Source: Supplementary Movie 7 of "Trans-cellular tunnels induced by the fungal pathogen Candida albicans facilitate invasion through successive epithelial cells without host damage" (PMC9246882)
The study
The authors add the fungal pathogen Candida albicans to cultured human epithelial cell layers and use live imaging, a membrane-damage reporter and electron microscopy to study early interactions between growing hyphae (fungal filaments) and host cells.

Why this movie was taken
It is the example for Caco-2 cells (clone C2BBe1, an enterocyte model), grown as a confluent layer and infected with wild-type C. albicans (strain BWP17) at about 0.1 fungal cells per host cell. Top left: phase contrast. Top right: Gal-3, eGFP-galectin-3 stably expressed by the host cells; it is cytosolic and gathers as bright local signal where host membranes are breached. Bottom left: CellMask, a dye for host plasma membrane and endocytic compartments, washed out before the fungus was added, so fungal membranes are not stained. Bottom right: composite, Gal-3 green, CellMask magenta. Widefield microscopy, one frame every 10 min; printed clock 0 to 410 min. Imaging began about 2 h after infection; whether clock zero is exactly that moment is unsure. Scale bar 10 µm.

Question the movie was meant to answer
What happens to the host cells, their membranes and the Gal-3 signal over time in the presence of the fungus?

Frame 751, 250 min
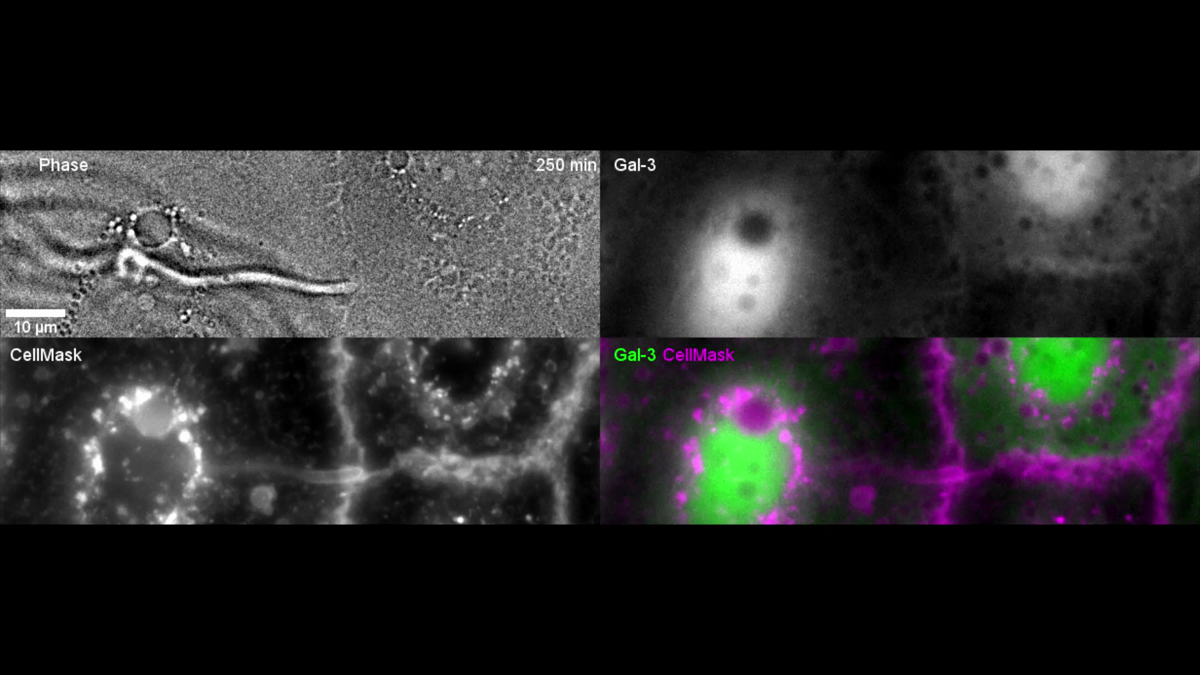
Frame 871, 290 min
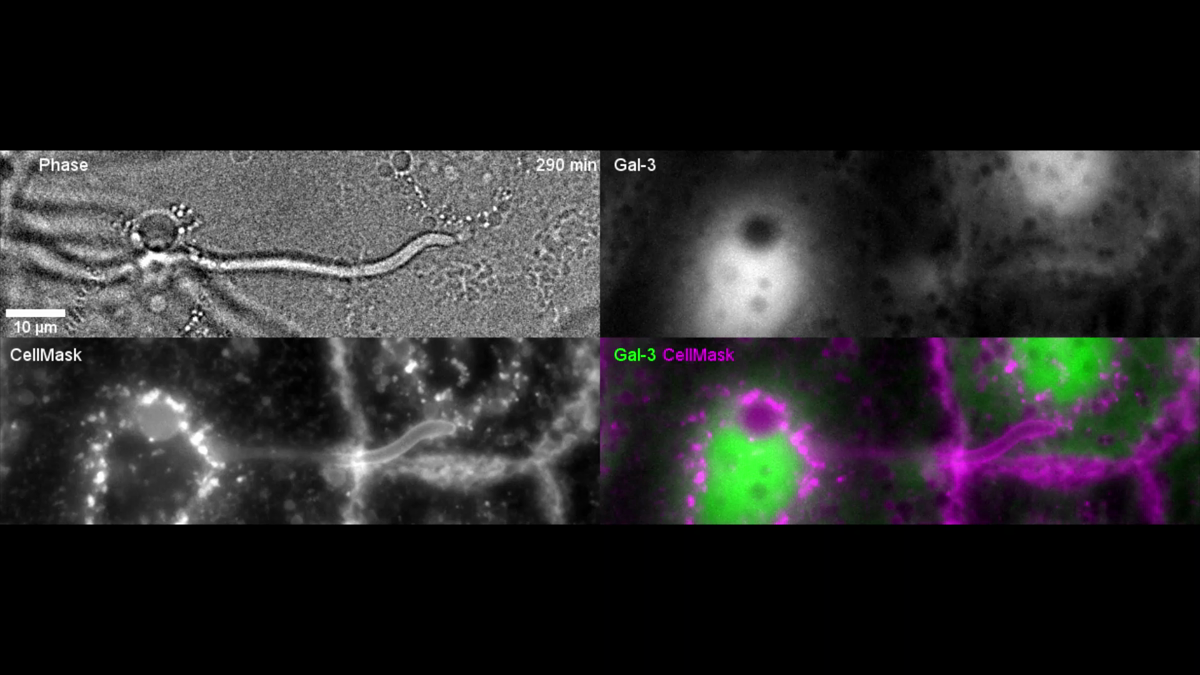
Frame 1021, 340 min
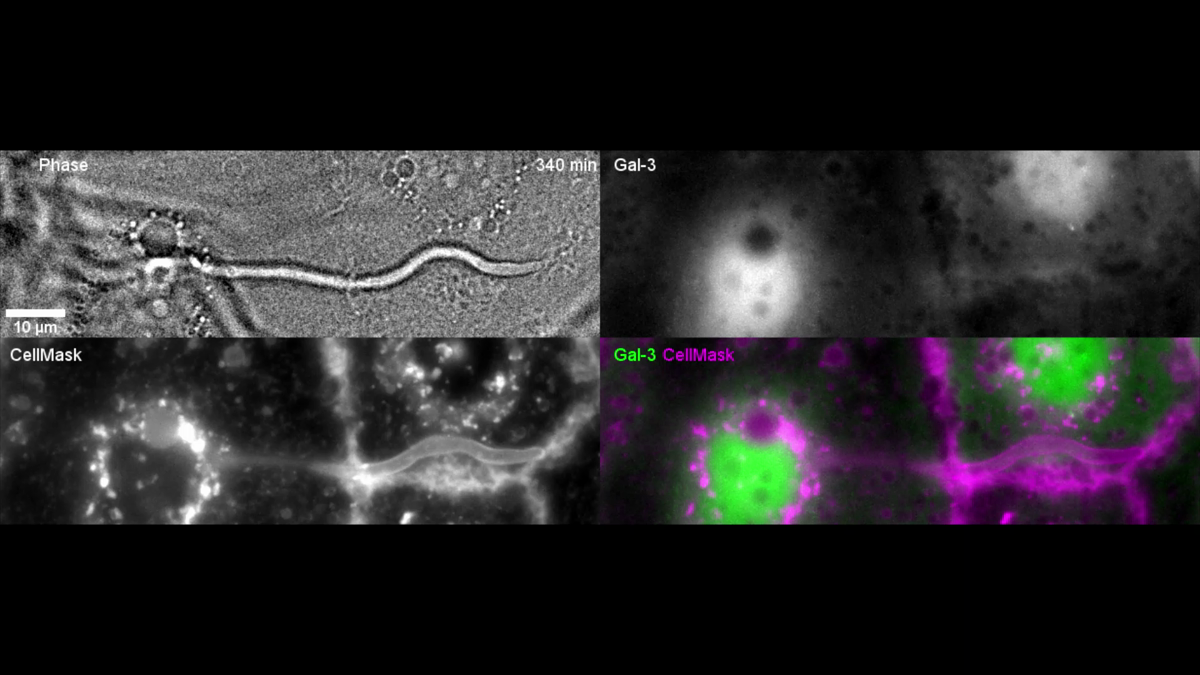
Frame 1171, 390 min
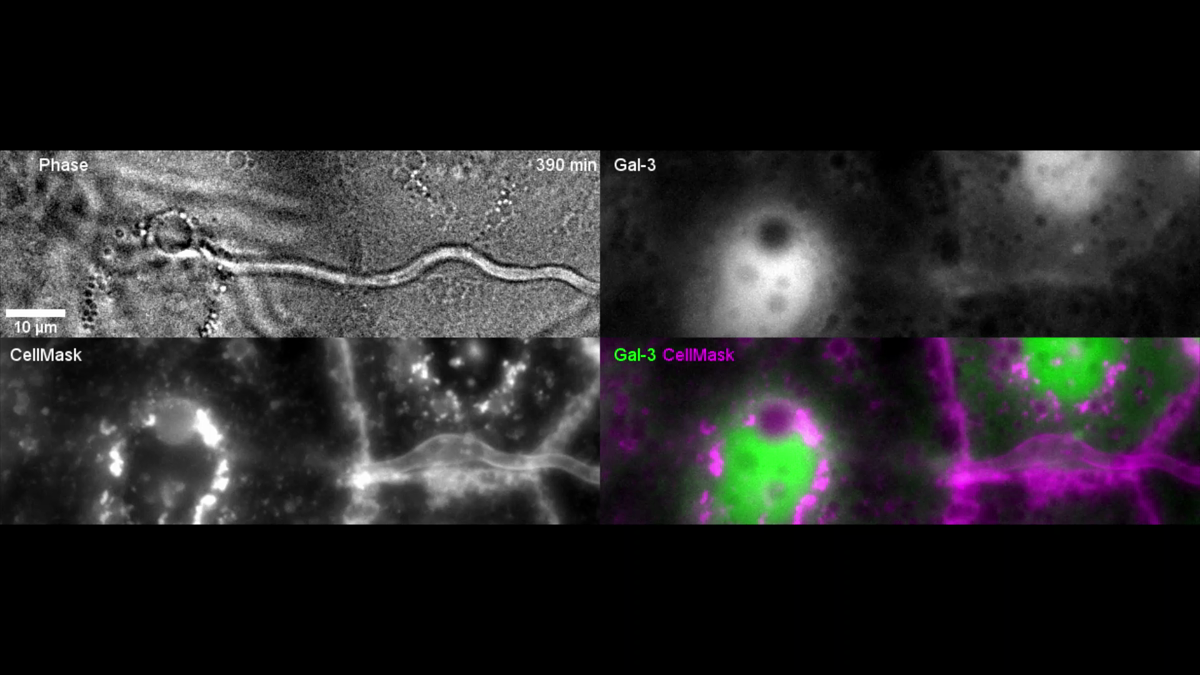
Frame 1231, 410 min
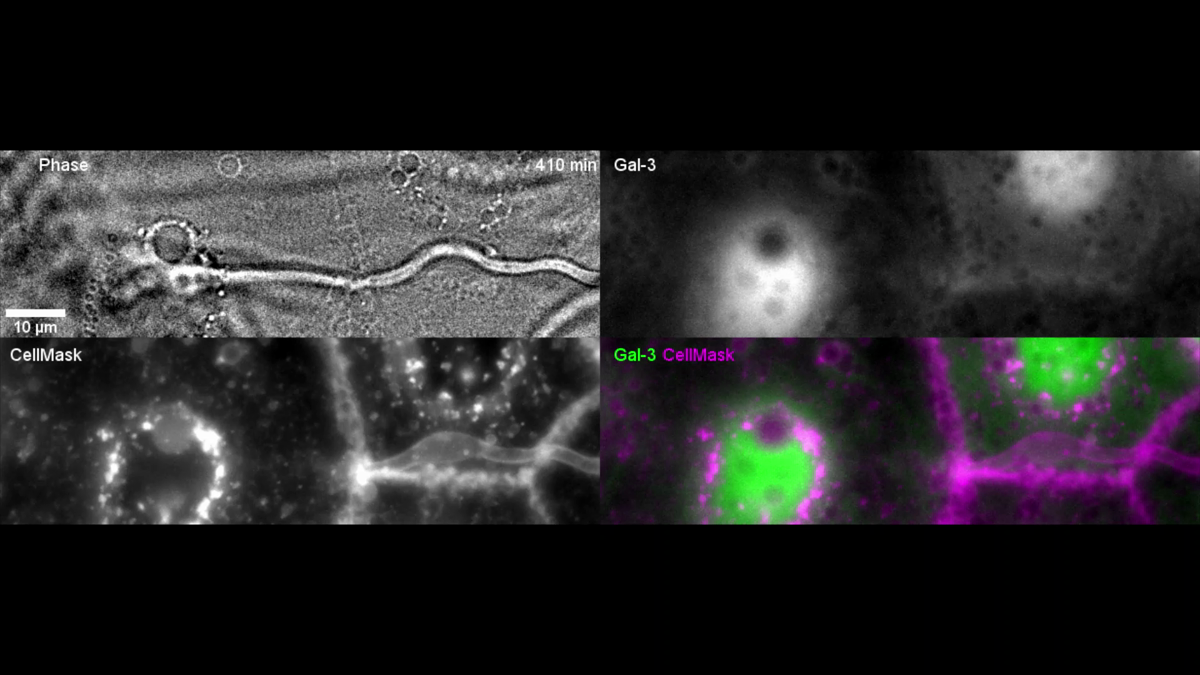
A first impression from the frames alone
The sleeve opens on the concave side of the bend, so membrane tension could explain the ballooning as well as inflation. Seen: the hypha bows toward the nucleus and stays against the nuclear-side wall, while the other sleeve wall separates from it on the inside of the bend, widens from 350 min and then levels off. Inference: a taut membrane would tend to leave a curved stiff rod and span the bend like a bowstring. Fluid entry, added membrane or leakage from the pocket could also open it. The same study's Supplementary Movie 9 labels a similar event as inflation, so ballooning itself is not new. Its placement on the concave side is the unexplained part.

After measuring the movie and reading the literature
Host membrane balloon opens inside one hyphal bend
The host membrane sleeve around one invading Candida hypha opens on the inside of one bend, but two other bends of that hypha stay tightly wrapped and the one other filmed sleeve balloons on a nearly straight stretch, so bending is probably not what makes it open.

First, what was not tested: fluid entry, membrane tension and true volume. The images are maximum projections, depth differs by about one slice in the segmentation, and only one sleeve opened at a clear bend. Cause is therefore inferred.

A Candida hypha inside a second Caco-2 cell curves around the side of the nucleus, wrapped in a host-membrane sleeve. After 350 min one wall peels away on the inside of the bend while the other stays against the hypha. This is real: registration is good to about one pixel, the nuclear-side wall remains about 1 µm from the axis, and the other wall moves to about 3-4.6 µm. The gap is about 1.2 µm at 330-350 min, 2.4 µm at 370 min and 2.9 µm at 400 min. The sleeve was already somewhat wide earlier, and growth slows without clearly stopping.

Does a taut membrane explain it? Part of the evidence says yes. The free wall becomes nearly straight, within two pixels of a chord at 370-400 min, and shortens slightly. The dome that would refute tension is not seen.

Other evidence says tension is not enough. The bend precedes the main opening and shows no later trend. Two of two other measured bends of this hypha, with mostly similar curvature, stay tight; they look shorter, so a bowstring would open less there, and this control is moderate. In the one other filmed inflation, Movie 9, the largest opening lies on both sides of a nearly straight shaft. Yet that same sleeve opened first on its slightly concave side at 10 min and leaned to the concave side at 30 min, which favours some role for shape in direction.

The better account is one of the paper's tunnel inflations, later than the bend, with the wall moving out on one side. The paper reports them in 38 of 153 Caco-2 events and, by electron microscopy, shows pockets with vesicles, three of five joined to glycogen. Direction is unresolved: here the inside of the bend is also the side away from the nucleus.

The nearest paper is the source itself. Its Fig. 3A-B shows this hypha only to 350 min, and I found no discussion of side or curvature in the text, Figs 3-5 or the supplement text. Searches gave no paper linking sleeve detachment to hyphal bends. What is left as new is the placement in a single event.

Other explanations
Bowstring tension alone: predicts the flat chord and slight wall shortening seen. Against: opening lags the bend, 2 of 2 other bends stay tight (weakened by their shorter arc), Movie 9 opens on both sides of a straight shaft, and the free stretch ends in a notch near x=143-150 instead of running on as a tangent. 10% as sole cause, 35-40% as contributor.
Nuclear side sets the direction: concave side and side away from the nucleus coincide in this one event, so it cannot be separated; about 30%.
Contact with a glycogen store, as in 3 of 5 EM inflations, as the source of contents: no glycogen label here; 25-35%, compatible with inflation.
Added membrane: untested; 15% as main cause, and not exclusive of inflation.
Projection or channel misalignment: under 5%; walls are symmetric elsewhere and phase shows a faint second edge along the balloon at 390-400 min.

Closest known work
PMC9246882 (source, opened) is nearest: same cells, same kind of ballooning, named inflation and linked to glycogen. Left as new: only the concave-side placement and nearly flat free wall of one sleeve.
PMC8755444 (passages opened): invasion pockets adhere tightly to the hypha in TR146 oral cells and suffer mechanical stress; no ballooning at bends in passages read.
PMC10581180 (passages opened): macrophages fold Candida hyphae inside phagosomes; folding of the hypha, not detachment of membrane.
PMC8803057, PMC6134096 (abstract openings only): membrane protection by autophagy machinery and hypha-driven phagosome damage.

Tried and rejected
First automatic lower-wall trace leaked into the cell border proximally from 370 min; replaced by a guided trace with hand-read start points within 4 px, which limits fine shape claims. The upper-wall trace at 360 min jumped to a vesicle. A convex-hull test ran across two inflections and cannot disprove pressure. Movie 8 XZ height 25-29 px at the bend against 15-19 on parts of the flanks is about one slice, too coarse to prove volume gain. Movie 9 upper and lower gaps vary (at 70-80 min the lower gap is larger, 10-11 against 4-6 px, at near-zero curvature), so they neither follow nor clearly oppose bend side throughout. HeLa Movie 6: strongly bent hypha without clear balloon, but curvature was not measured and the paper says one of its two filaments lacks a circular sleeve.

